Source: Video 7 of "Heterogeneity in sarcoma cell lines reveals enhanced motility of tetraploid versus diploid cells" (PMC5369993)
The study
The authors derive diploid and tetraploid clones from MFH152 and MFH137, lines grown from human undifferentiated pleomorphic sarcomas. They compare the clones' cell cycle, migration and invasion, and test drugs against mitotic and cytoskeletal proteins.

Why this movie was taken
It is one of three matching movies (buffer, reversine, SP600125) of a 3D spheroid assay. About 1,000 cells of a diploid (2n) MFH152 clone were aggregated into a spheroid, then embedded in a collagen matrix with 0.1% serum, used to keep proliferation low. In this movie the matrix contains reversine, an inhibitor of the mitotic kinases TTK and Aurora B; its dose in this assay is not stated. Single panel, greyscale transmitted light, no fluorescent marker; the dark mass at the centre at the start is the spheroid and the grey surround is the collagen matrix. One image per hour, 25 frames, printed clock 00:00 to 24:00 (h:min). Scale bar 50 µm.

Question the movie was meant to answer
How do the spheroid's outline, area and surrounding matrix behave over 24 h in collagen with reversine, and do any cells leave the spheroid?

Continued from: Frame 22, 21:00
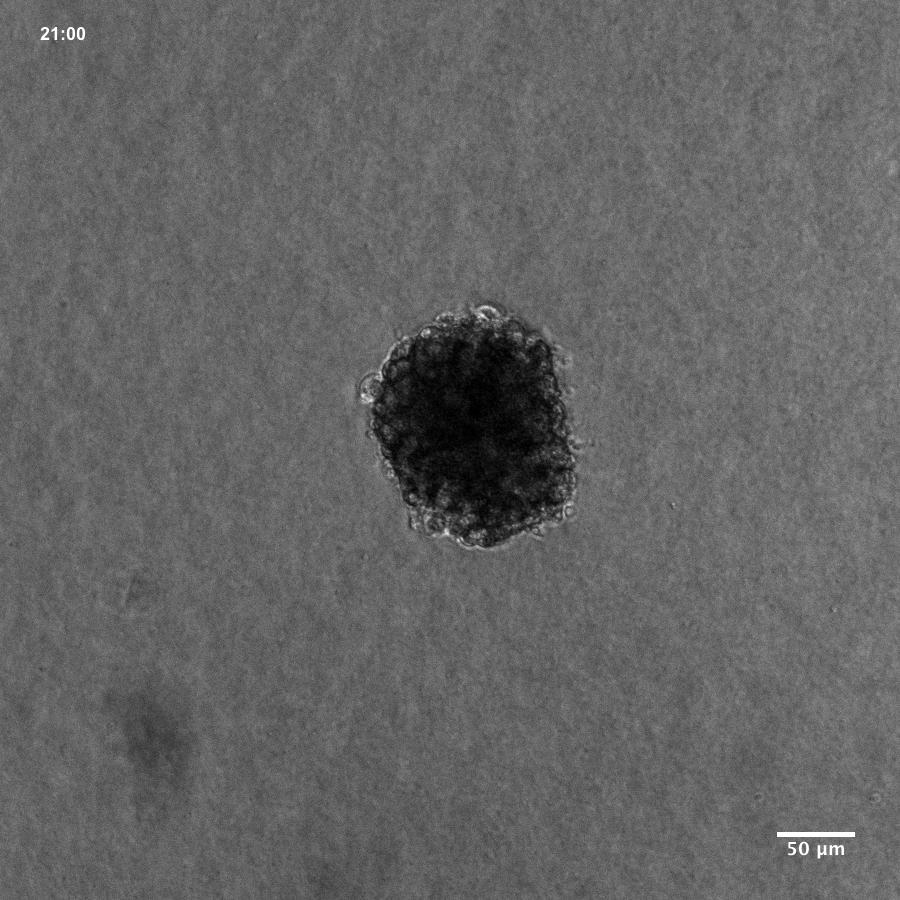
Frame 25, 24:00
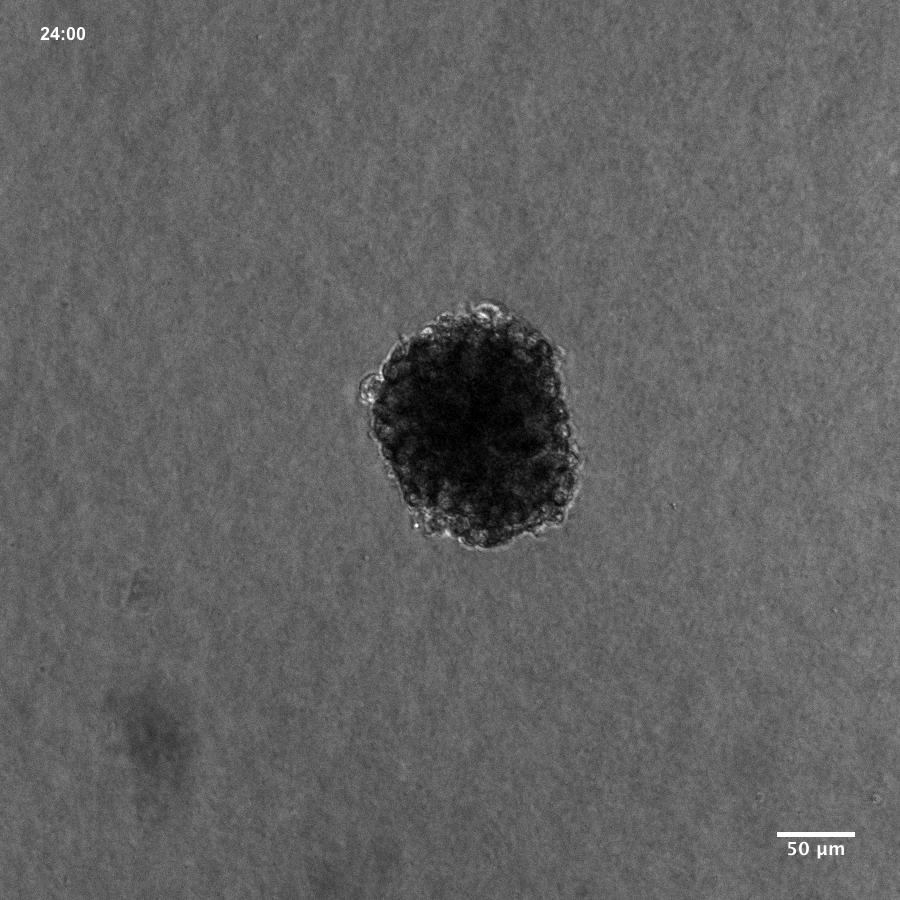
The surface cells end the day withdrawing their longest protrusions, and the spheroid has not invaded. Opposite the rounded cell, the surviving beaded spike persists through 23:00 but is gone at 24:00, leaving a smoother edge. A spike at the base is clearest at 22:00, then shortens by 23:00 and is a low stub at 24:00. Actin disassembly or failed collagen adhesion could explain both losses, though a small focus change may add to the smoothing at 24:00. A fine spike remains on the shoulder above the rounded cell, so probing has not stopped everywhere. This supports poor stabilisation as one limit on escape.

Over 24 h the spheroid ends about 130 by 150 µm, only some 3% smaller in area. No cell body leaves, the rounded cell stays attached, and the collagen shows no alignment or tracks. Its small inward shift has not grown since about nine hours. The cells thus probably probe the matrix without gaining effective traction or clearing a path.

In buffer, this clone's spheroid and its outgrowth cover roughly four times their starting area by 24:00, with many elongated cells deep in the collagen, so neither low serum nor a poorly invasive clone explains the arrest. Reversine probably blocks escape, with one spheroid per condition shown. The nearly unchanged size also cannot rule out balanced division and death.

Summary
Cell–cell adhesion and cortical tension probably hold these sarcoma cells in a compact nodule. To escape, cells would have to grip collagen, pull on it or cut through it, and release their neighbours. From 00:00 to 03:00 the spheroid stays oval, roughly 130 by 155 µm. It then compacts slightly until about 09:00: scallops soften, area falls about 3%, and the nearby collagen shifts inward by about half a micrometre, fitting a weak pull that then stops growing. Fine irregularities appear on one flank by 06:00, and by 12:00 several sites bear projections up to about 10 µm long, probably actin-rich protrusions probing the matrix. Two neighbouring spikes stand out from 16:00 to 19:00; the lower, at a site first occupied at 13:00, is lost by 20:00 and the other, up to 10–15 µm long, by 24:00. No cell body follows a spike outward. Meanwhile some surface cells round up, and the spheroid darkens until about 16:00.

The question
With reversine, the spheroid keeps its overall outline and all but about 3% of its area for 24 h (compare 00:00, 12:00 and 24:00). Its edge changes only locally, through knobs and short spikes, clearest at 12:00 and 18:00. The collagen shows no visible alignment or tracks, only the small inward shift, and no cell is seen leaving; even the loosely held rounded cell is attached at 24:00. In the matching buffer movie the same clone bears protrusions from the start, sheds separate cells before 09:00, and with its outgrowth covers about four times its starting area by 24:00. The SP600125 spheroid stays compact, much as here. The comparison supports inhibition of invasion by reversine, as the authors' video legend states. One spheroid per condition, one focal plane and an unstated dose leave its strength and target open.

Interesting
1. The treated cells protrude late, then lose their longest spikes without moving. Reversine may act outside mitosis: in colon carcinoma cells it and SP600125 abolish JNK1/2 phosphorylation and slow migration, and JNK substrates include the adhesion protein paxillin [PMC6081478]. Both drugs also hit TTK and Aurora kinases, so the shared effect here does not separate the targets. I am moderately confident these are protrusions, but not of the cause. Selective TTK, Aurora and JNK inhibitors, with labelled actin and paxillin and collagen reflection, would test it.

2. The core falls from about 45% to 13% of the brightness of the adjacent collagen, most of it by 12:00, while the collagen stays steady. A 3% area loss is too small to explain this. The SP600125 spheroid darkens strongly and the spreading buffer spheroid less, so it is not specific to reversine. Cells may be packing, thickening the spheroid in depth, scattering more light or dying. The darkening is fairly certain, its cause is not. Volume imaging with nuclear and viability dyes, plus hypoxia staining, would separate these.

3. The rounded edge cell turns from smooth to granular at about 08:00–09:00 and stays so, and from about 16:00 other rounded cells and small bodies stand out beside it and along the lower flank below it. They could be dying or blebbing cells, perhaps after faulty division, or cells losing their neighbours. Confidence is low, since focus matters. Caspase and membrane-integrity reporters with a histone label would test this.

